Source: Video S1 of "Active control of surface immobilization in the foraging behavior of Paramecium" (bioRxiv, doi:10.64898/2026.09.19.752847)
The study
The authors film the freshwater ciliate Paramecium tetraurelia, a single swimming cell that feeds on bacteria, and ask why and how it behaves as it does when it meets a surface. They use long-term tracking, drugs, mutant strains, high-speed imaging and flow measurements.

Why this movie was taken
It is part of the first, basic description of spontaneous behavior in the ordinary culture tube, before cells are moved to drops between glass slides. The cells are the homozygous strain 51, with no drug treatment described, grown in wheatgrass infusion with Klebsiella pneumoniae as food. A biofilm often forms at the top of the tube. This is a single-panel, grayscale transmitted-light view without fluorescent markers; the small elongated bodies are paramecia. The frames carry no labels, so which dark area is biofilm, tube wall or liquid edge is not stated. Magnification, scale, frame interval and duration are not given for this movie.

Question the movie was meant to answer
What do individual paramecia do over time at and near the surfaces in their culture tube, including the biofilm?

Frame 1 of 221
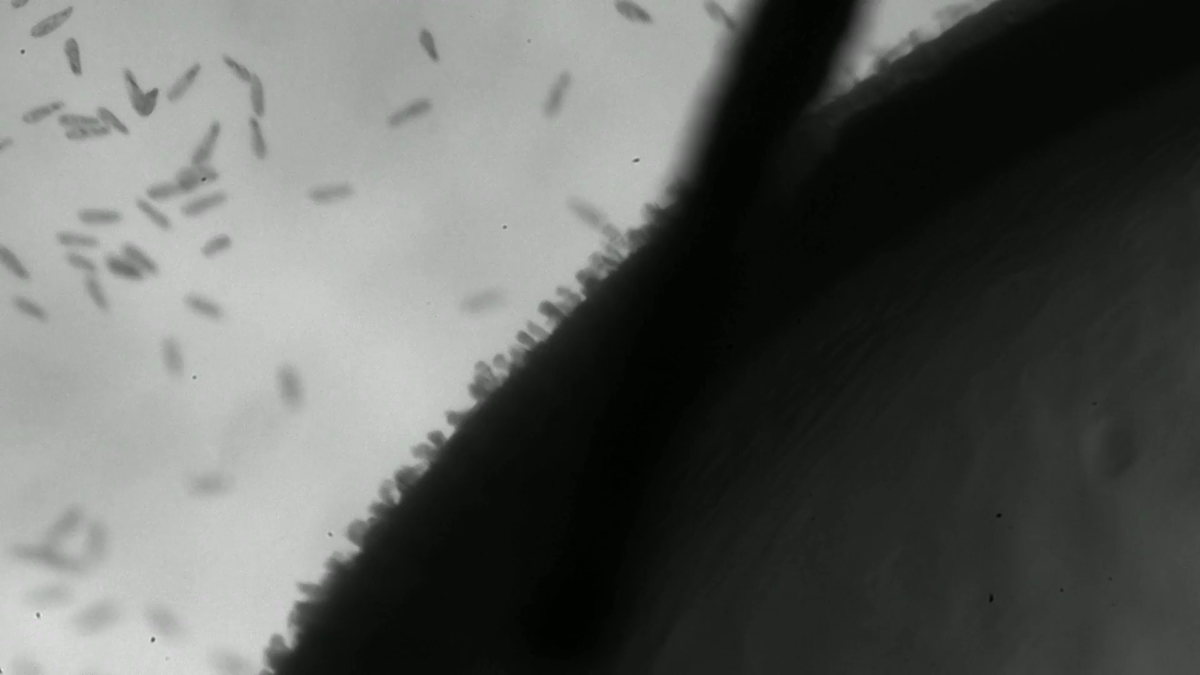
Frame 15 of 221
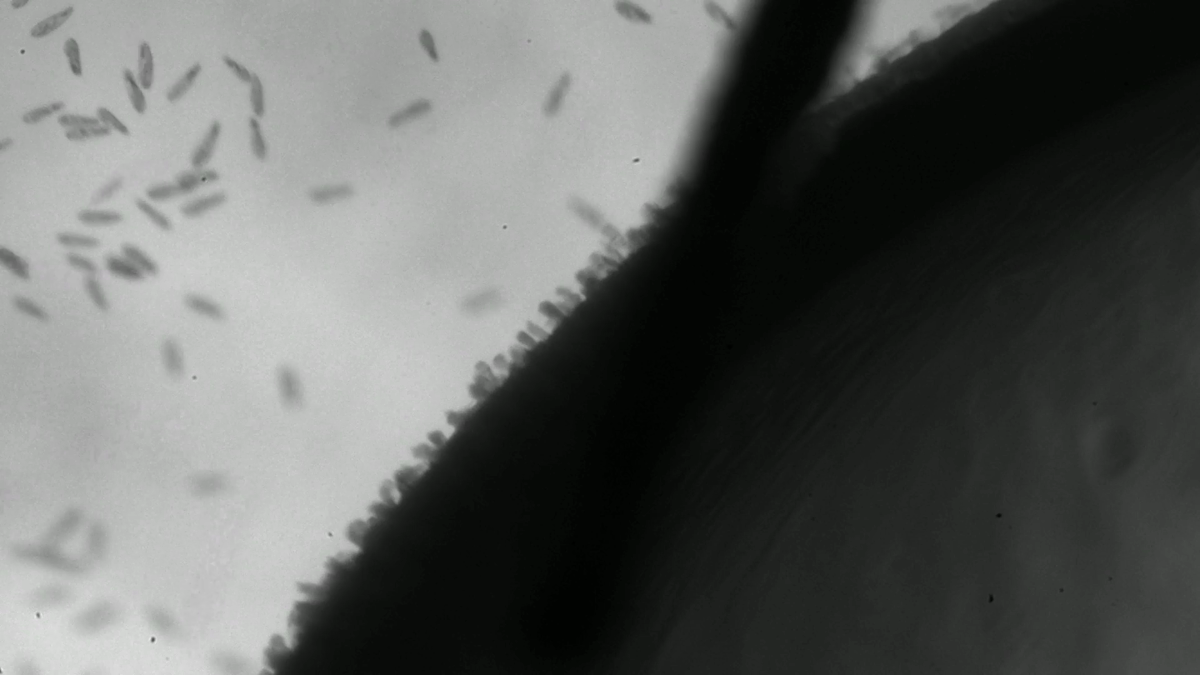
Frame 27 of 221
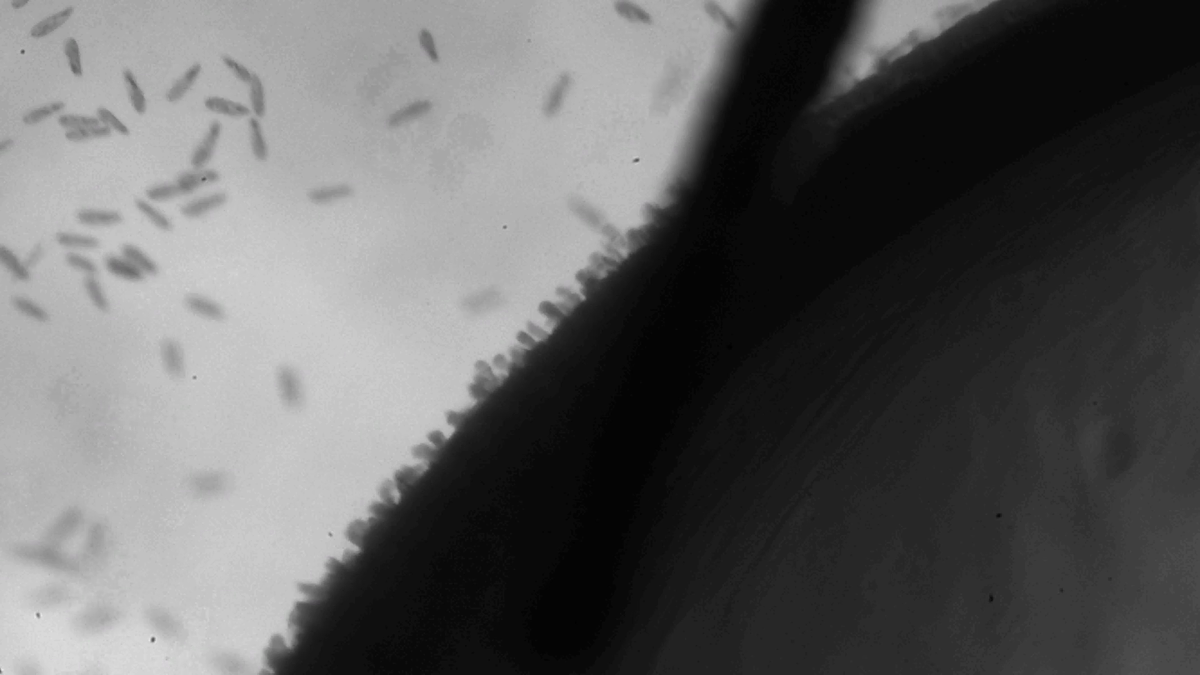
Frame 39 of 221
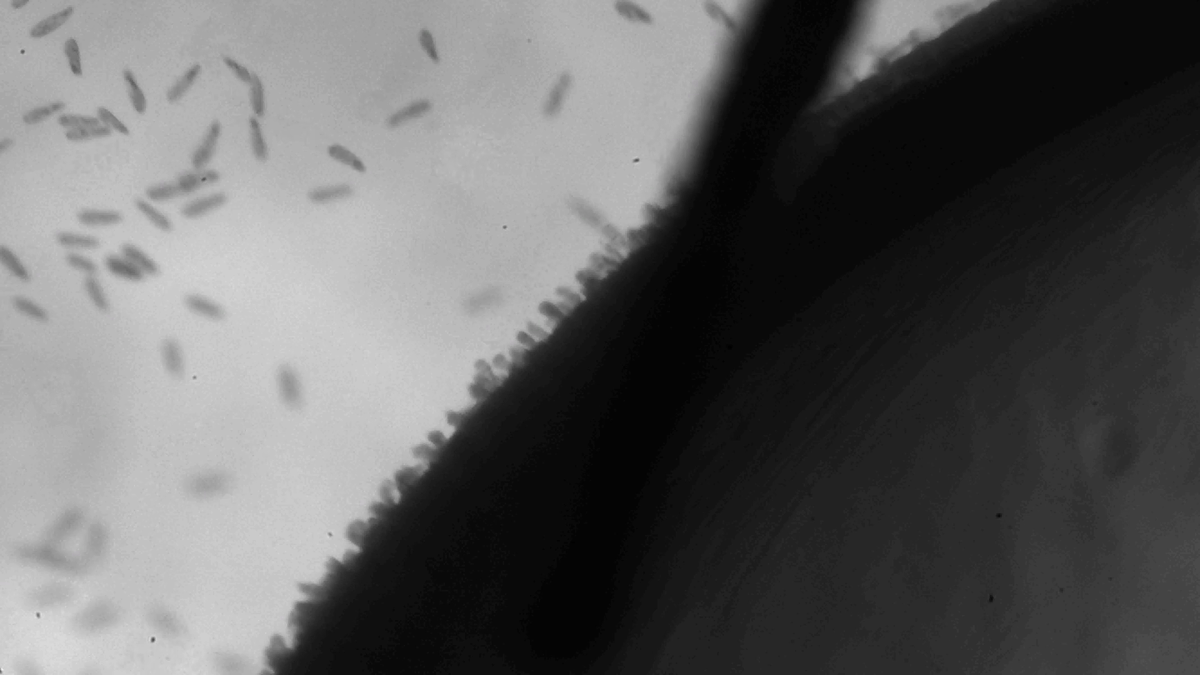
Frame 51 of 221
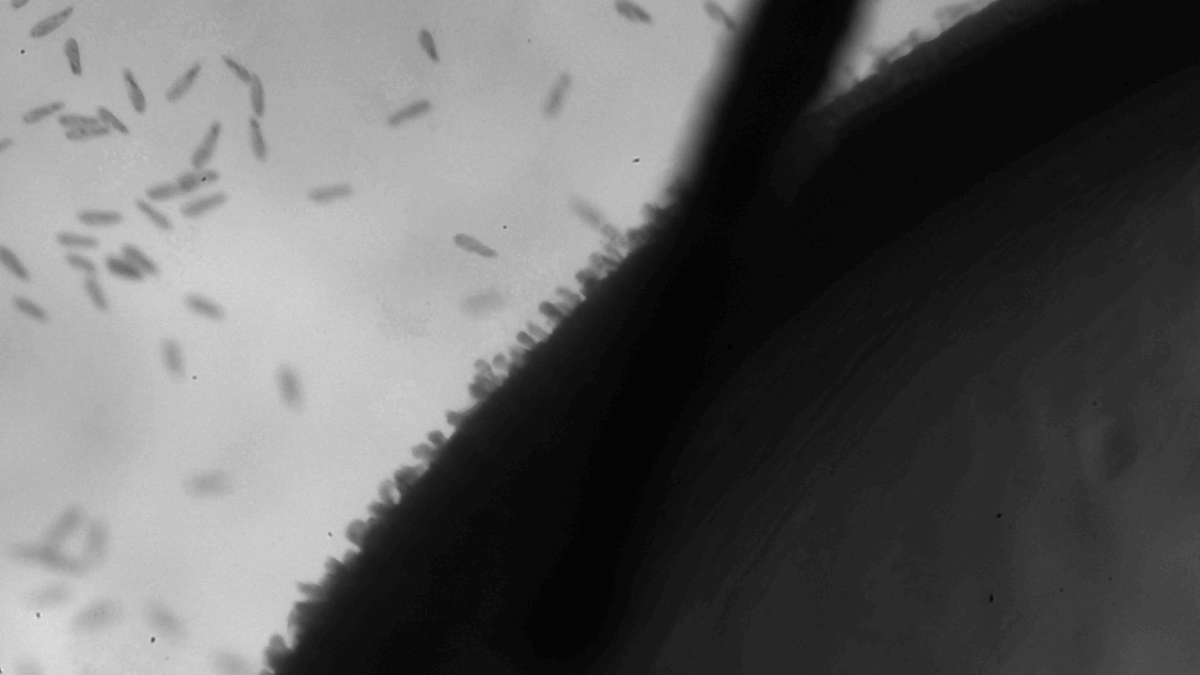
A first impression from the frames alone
Most of the population stays at rest with almost no visible exchange with swimmers. In the frames, dozens of paramecia keep the same position, angle and outline from first to last. No cell clearly leaves this state and no swimmer is clearly seen to enter it, although several swimmers pass. Paramecium is usually described as a continuous swimmer, so a mostly immobile population in its own tube is notable. Stillness of isolated cells suggests that each holds a surface itself (inference). If so, the resting state turns over slowly compared with the movie's length. Death or stalling is not excluded.

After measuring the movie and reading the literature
Most paramecia sit still while a few swim
All 42 paramecia followed on the clear side of their culture tube stayed parked through nearly all of this short clip, which fits the minutes-long feeding rests that the authors already report, if the film lasts only about ten seconds as the swimming speeds suggest.

Two limits come first. The paper gives no frame interval for this clip, so turnover per minute cannot be measured; and cilia or feeding currents cannot be resolved, so life cannot be tested cell by cell.

A paramecium that meets a surface can bounce, slide or park there and filter bacteria. The first reader saw that most cells here are parked with almost no exchange. The parking is real: 0 of 42 clear-side cells that I followed left between frames 16 and 221. A cell that did depart makes the same test fall to zero, although faint overlapping swimmers can escape it. These are not lens marks or frozen video: the residents creep by about half a pixel to one pixel with wall and biofilm, while dust stays put.

The statement about exchange is too strong. In frames 1-15 one dark cell pivots against a resident, then swims to the biofilm and works in among attached cells until about frame 100. Two more cells move off from, or pass, resting cells in the opening frames. These are three possible launches and no proven one, because nothing precedes frame 1. A bulge at the biofilm edge also comes and goes.

Does rest turn over slowly? Only relative to a short film. Assuming a 120-micrometre body and the paper's common speed of 500 micrometres per second, the clip lasts about 11-13 seconds (inference). The reported mean rest of 193 seconds predicts about two or three losses, and none has a chance of 0.06-0.14. Loss rates that I measured in the drop of Video S4 make zero rarer still, 0.014 for all resting cells and 0.15 for long-established ones. This counts somewhat against a plain match, and leaves about a 15% chance that tube-wall rests are truly longer than drop rests.

The other movies support ordinary rest. In S4 occupied positions fall from 0.85 after 15 seconds to 0.36 after three minutes and 0.05 after twenty. In S5 stationary dark pixels abound with bacteria and nearly vanish in filtered medium. S2 shows attached cells among bacteria, which the paper reports are feeding.

The best explanation, about 85% likely, is thigmotactic feeding rest. The stillness of 42 cells is seen; feeding, life and the ciliary mechanism are untested in this clip. The paper reports and plots the behavior (Fig. 1A, 1C, 1E-F), and a review traces it to Jennings in 1897. The finding is sound on stillness, overstated on exchange, and already explained.

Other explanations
1. Rest in the tube is truly longer than in drops: about 15%; it refines rather than replaces the best explanation. For: 0 of 42 losses, chance 0.014-0.15 under S4 rates. Against: one clip, inferred duration, residents selected for persistence, 3 possible launches in frames 1-15.
2. Many residents dead or stalled: about 5% as main explanation. For: no visible life sign at this scale. Against, by analogy rather than test: feeding cells in S2 and turnover in S4; here, cells at many focal depths. A few dead cells cannot be excluded.
3. Codec freezing makes moving cells look still: under 2%. Positions agree across refreshes.
4. Debris or marks on the optics: under 1%. Residents drift with the tube, dust does not.
5. Mating or cell-cell adhesion: about 2%. Many residents are isolated; strain homozygous and cultured non-autogamous.

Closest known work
Nearest: the source preprint (opened), same strain and same phenomenon with dwell times from drops; left over is only the 0-of-42 count for the tube wall. 
Nearest independent paper: PMC8208649 (opened in passages), a review describing Jennings 1897 thigmotaxis, stalled cells with oral cilia beating and other cilia quiet; same state, no tube-wall dwell times in the passages read. 
PMC6284593 (opened in passages): P. caudatum accumulating and sliding at walls; moving cells, not rest. 
PMC10206458 (opened in passages): P. tetraurelia at pillars, with immobile intervals removed. 
Jennings 1897 and Iwatsuki et al. 1996 seen only as cited.

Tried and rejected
Component segmentation merged touching cells; replaced by hand-placed windows. Raw centroid shifts were inflated by swimmers and lighting; replaced by least-squares sub-pixel shifts with dust as reference. Resident drift against dust rejected as a life sign because wall and biofilm drift similarly. First S4 analysis ran out of memory, rerun, and loss separated from one-image detection gaps: absent from the next image 0.146, from the next five 0.130. The late approach near (44,177) rejected as an attachment. Four literature searches found no open paper with tube-wall dwell times.

